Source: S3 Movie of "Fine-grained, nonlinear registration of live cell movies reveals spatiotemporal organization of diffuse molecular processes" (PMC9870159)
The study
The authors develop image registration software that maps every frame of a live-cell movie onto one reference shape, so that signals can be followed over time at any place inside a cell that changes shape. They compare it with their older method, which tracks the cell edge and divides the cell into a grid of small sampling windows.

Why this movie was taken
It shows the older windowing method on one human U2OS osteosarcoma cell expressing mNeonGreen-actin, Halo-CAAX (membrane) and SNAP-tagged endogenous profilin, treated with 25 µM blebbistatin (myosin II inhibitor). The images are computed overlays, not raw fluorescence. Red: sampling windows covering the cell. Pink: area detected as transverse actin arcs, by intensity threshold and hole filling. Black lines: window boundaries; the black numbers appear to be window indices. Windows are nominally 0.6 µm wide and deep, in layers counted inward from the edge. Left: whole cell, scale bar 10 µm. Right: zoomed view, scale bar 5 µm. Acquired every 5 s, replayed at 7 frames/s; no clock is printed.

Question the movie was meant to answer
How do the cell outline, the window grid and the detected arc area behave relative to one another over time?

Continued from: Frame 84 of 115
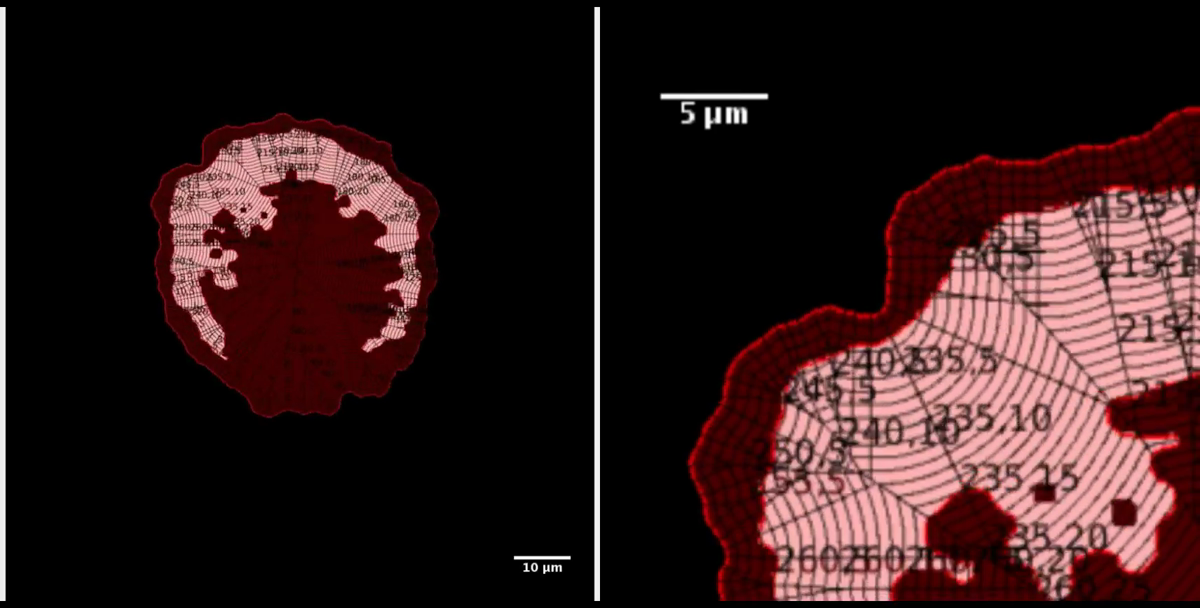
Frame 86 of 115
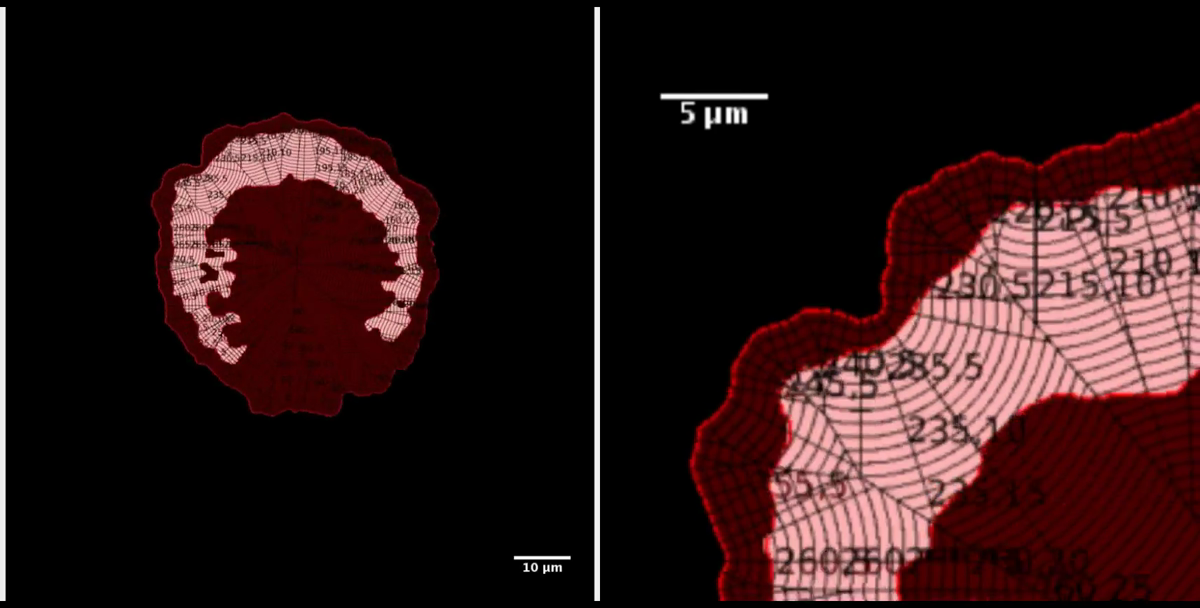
The arcs probably do not disperse in these 10 s. Deep in the upper bulge, the perforated inner extension, about 7–9 µm across, stays detected for the first 5 s while gaps nearly 2 µm wide open in it, then disappears in a single step. Flowing or blebbistatin-loosened bundles are unlikely to clear that distance so fast. The gaps probably cut dim inner bundles off from the belt, and the detection dropped them. The new, smoother inner border runs along the outer side of the former gaps and cleft, which may mark a real transition from dense arcs to sparser actin.

On the opposite upper side, ragged inner lobes vanish at the same moment, while both lower ends of the belt thicken, so a uniform loss of arcs is unlikely.

The edge and the notch barely move. Index 235's jump, which I took as real slippage, mostly reverses within 5 s, so it was partly grid flicker. Its layer 20 nevertheless switches from arc to non-arc.

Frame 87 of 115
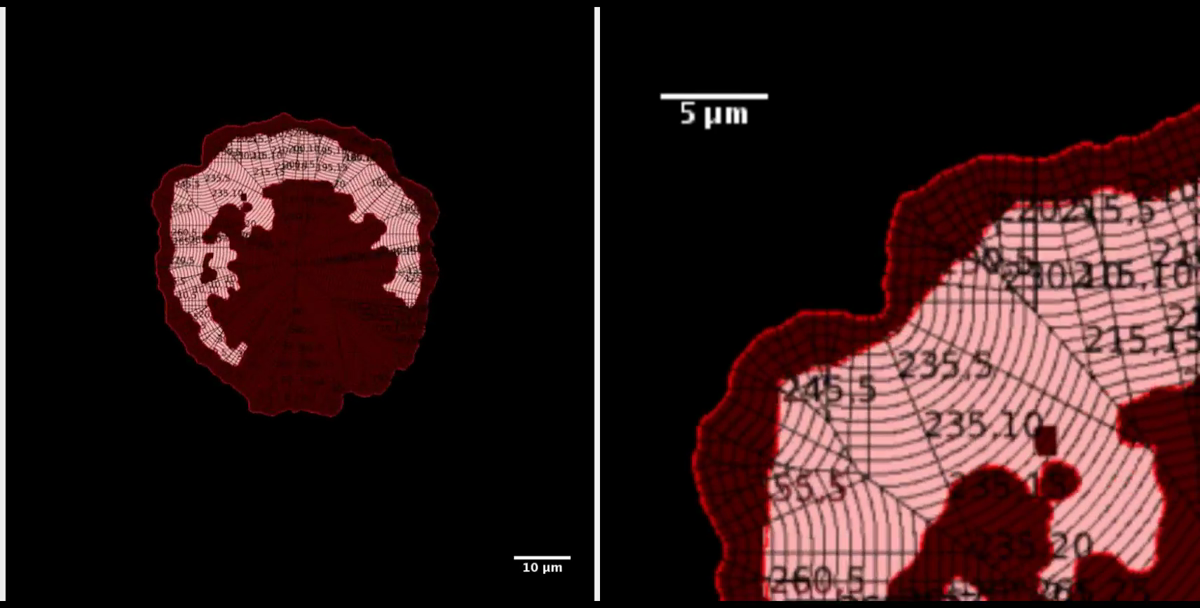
The inner actin probably never left the upper bulge: the extension lost at the last step is detected again 5 s later, reaching about 8 µm toward the cell centre beside a large gap. Neither arc assembly nor flow is likely to restore so much so quickly, and raw actin there, in the companion movie, brightens by only a percent or so. Dim actin has therefore reconnected to the belt above threshold. The returning area crosses the smooth inner border I noted, but that border still marks a real step: the extension is dimmer than the belt and brighter than the cell interior, sitting just above the detection level.

Ragged lobes also return on the opposite upper side, while both lower ends of the belt thin and one shortens by about 6 µm. The thickening I noted there was therefore flicker, and this step shows no trend attributable to blebbistatin.

The edge barely moves, apart from a shallow dip in the bulge's crown filling by about 0.4 µm. Deep windows still shift: label 215,10 moves about 2 µm, and 235,20 now straddles arc and gap.

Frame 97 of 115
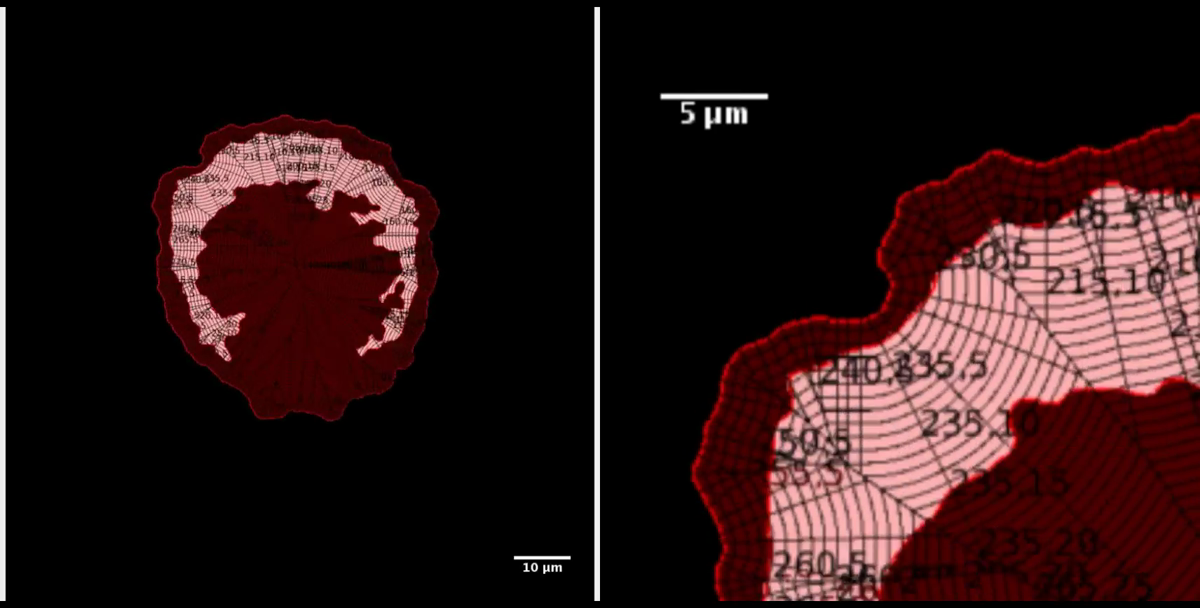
The inner actin of the upper bulge loses its detected connection to the belt before the detection drops it. From about 15 s in, the cleft on the crown side cuts outward, and the neck of detected arcs between it and the enclosed gap narrows unevenly from about 5 to 1–2 µm. The extension stays attached until the last frame but one, then disappears in a single 5 s step. Over the whole interval, raw actin in the companion movie fades by only about 5% in both extension and belt. A slow, general dimming has therefore brought already dim actin down to the detection level, rather than a local collapse of the neck; myosin inhibition or bleaching could contribute.

The new inner border again follows the outer side of the former cleft and gap, as expected if bundle density steps down there. Meanwhile the belt's far lower end gains roughly 10 µm as a thin, perforated strip, so the mask does not shrink uniformly.

The edge shifts only about 0.5 µm. Index 235 stays behind the notch, yet its layer 15 switches from mostly arc to non-arc; near the crown, 230 labels flicker.

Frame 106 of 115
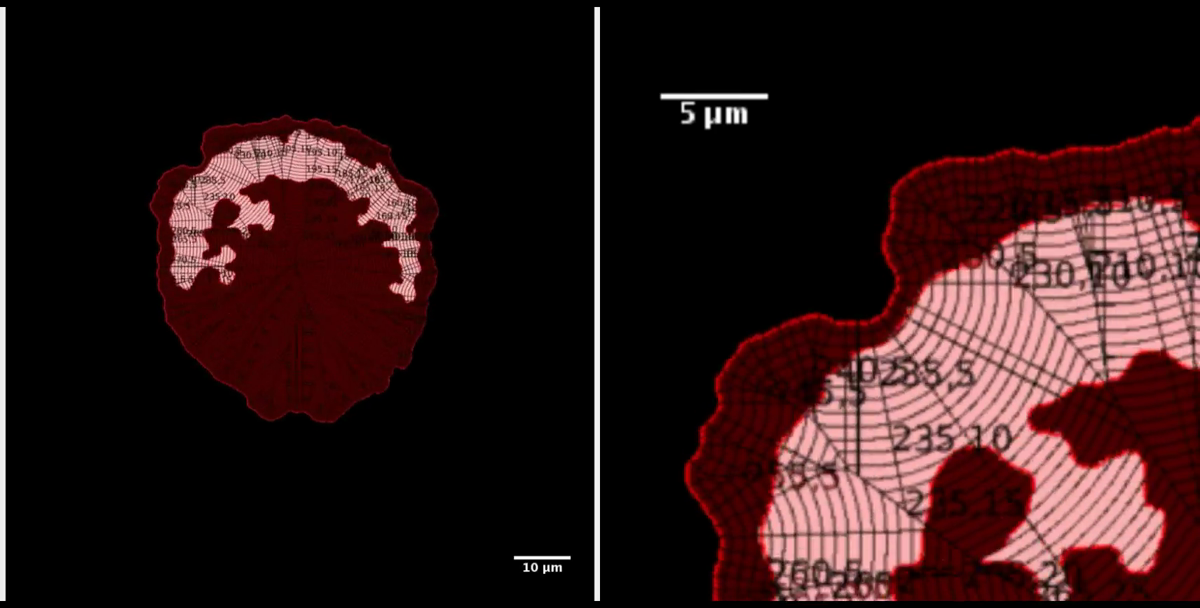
The dim inner bundles in the upper bulge probably stayed in place while undetected, because their detected connection to the belt comes back before they do. The extension is absent for about 40 s. During the second half, a thin spur of detected arcs projects inward where the neck was lost, then the whole extension, 7–8 µm across, reappears in one 5 s step around a large gap. This reverses the earlier neck-then-loss sequence and strengthens the case for reconnection above threshold.

In that same step the belt's near lower end loses over 10 µm, so detection does not shift uniformly. The far end's strip, which I used against uniform arc loss, goes within 15 s and partly returns: it was flicker.

Actin assembly probably favours the bulge's notch-side shoulder, which advances about 1 µm as the notch stays put. The arcs' outer border does not follow, and recedes slightly under the crown, widening the arc-free rim by about 1 µm. Label 235,15 now sits in the gap, with arc windows on both sides.

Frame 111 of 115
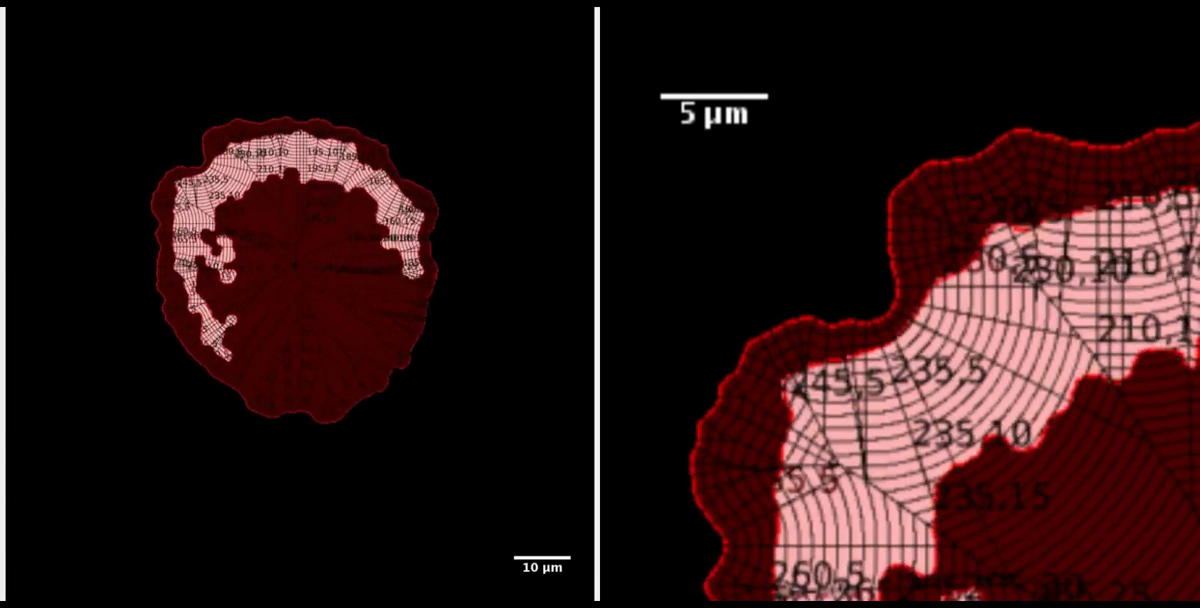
The inner actin of the upper bulge persists while detection drops it again. The extension stays attached for 20 s, then all of it disappears in one 5 s step, while raw actin there, in the companion movie, is unchanged. This time the neck between cleft and gap fluctuates between about 1.3 and 2.4 µm without narrowing steadily, so gradual thinning beforehand is not needed; a weak connection may be enough. The new inner border again follows the outer sides of cleft and gap, strengthening the case for a real step in bundle density there. In the same step the belt's near lower end regains over 10 µm as a thin strip, so single-step losses and gains say little about blebbistatin.

The bulge's crown advances about 1 µm, starting in the first 20 s and gaining about half of it in the last 5 s, probably from renewed local actin assembly. Arcs there do not follow, while on the flank's notch side detected arcs extend outward about 1 µm under a steady edge, perhaps through new bundling. Index 235 shifts only about 1 µm, so layer 15 stays outside detected arcs.

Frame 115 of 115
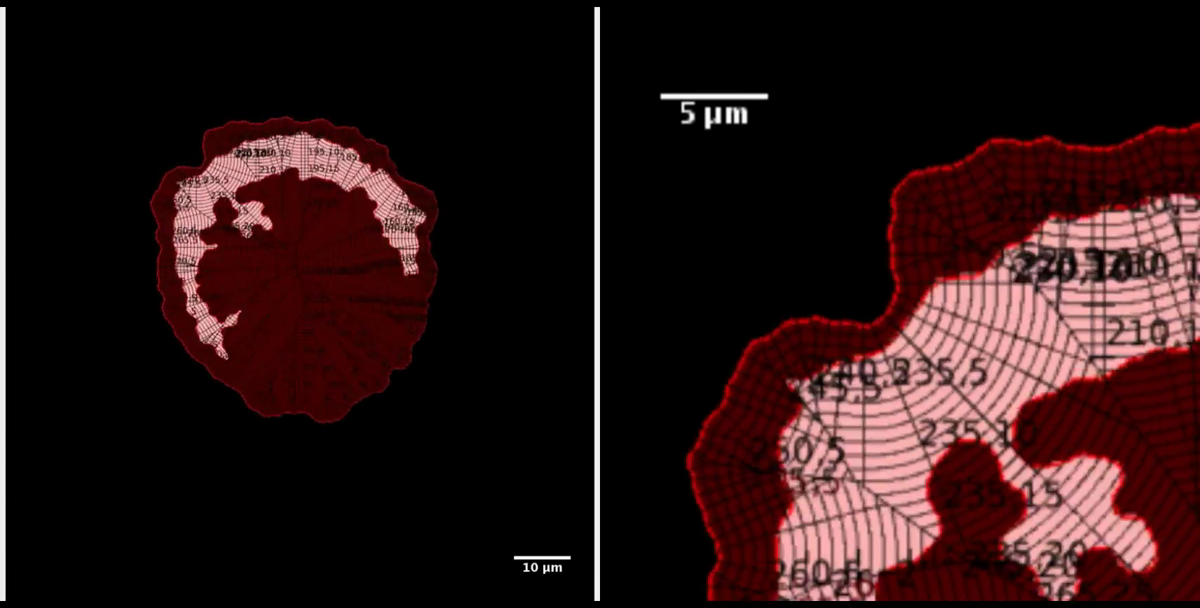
The dim inner actin of the upper bulge persisted throughout these 20 s. Its extension stays undetected for 15 s, then reappears in one 5 s step, far too fast for new arcs to form or flow in, and its raw actin in the companion movie hardly changes. It now joins the belt through a neck only about 1 µm wide, narrower than the neck seen before the last loss. Connection above threshold therefore seems to matter more than neck width. The gap beside it opens toward the cell centre, so hole filling cannot explain this return. The belt's near lower end also vanishes for 10 s and returns, so these jumps do not show blebbistatin-driven arc loss.

The crown slips back 0.3–0.4 µm in the first 5 s and at most about 0.7 µm over the interval, so a good part of the advance I noted last is kept. Detected arcs beneath it later recede about 1 µm, so edge and arcs still do not move together. Index 235 stays behind the notch, but layer 15 now straddles gap and arcs: grid position alone does not fix which actin network it samples.

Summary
In a spread cell like this, actin assembles at the membrane, partly from profilin-bound monomers, and flows inward; myosin II normally bundles it into transverse arcs. Over 9.5 min the cell stayed round but lengthened from about 51 to 56 µm along one axis, mostly in the first minute; its area grew about 8% by 150 s and then held. By 25 s its upper-left edge was bulging beside a notch. Neighbouring sectors then traded advances and retreats of about 0.5–3 µm over tens of seconds, while the notch stayed within about 0.3 µm after 180 s.

The detected arcs formed a closed belt until about 4 min. The lower stretch then dropped out for one frame, returned for most of a minute, and from about 5 min was mostly missing, leaving a horseshoe at 570 s with half the original arc area. Single 5 s jumps are threshold effects. The long loss is not: raw actin of this cell, in a companion movie, shows a broad ring fading by about a fifth while the cell interior fades about 5%, with the lower margin almost losing its contrast. Uniform photobleaching does not fit. Myosin inhibition or slow redistribution could, but no untreated period or drug-addition time is shown.

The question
The edge, arcs and window grid do not move together. The arc-free rim varies from under 2 µm at the notch to about 6 µm under protrusions, so layer 5 samples arcs in one sector and arc-free rim in another (frames 13, 35, 70). Edge and arcs can even shift oppositely (frames 21–35). Columns slip or flicker (frames 13–21, 84–86) and fan out behind the notch. Deep windows change class even where the edge is steady (frames 86–87, 97–115). The arc outline follows an almost constant intensity level, so slow dimming shrinks it and dim actin near that level flickers in and out. The movie answers clearly for the computed outlines, but only partly for actual arcs. It does not test the newer registration method.

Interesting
1. The notch persists from 25 s to the end while both flanks fluctuate, with arcs close behind it. An adhesion or actin cable may hold it. Persistence: confident; cause: a guess. Image paxillin and actin, then cut any cable by laser.

2. Protrusion alternates between neighbouring sectors. Local competition for actin monomers or regulators, or membrane tension, could cause this. Alternation: fairly confident; mechanism: unknown. Correlate sector velocities in edge coordinates, measure profilin and a Rac1 sensor there, and activate Rac in one sector to see whether its neighbour retracts.

3. The actin ring fades unevenly: the lower margin falls to the detection level by about 5 min, while the upper ring stays well above it. The inner extension of the upper bulge stays at nearly constant brightness while the mask drops and restores it, so it is a dim shelf inside the ring. Regional fading: confident; drug effect: unproven. Compare calibrated actin and myosin light chain before treatment, during treatment and after washout, with bleaching-matched vehicle controls.

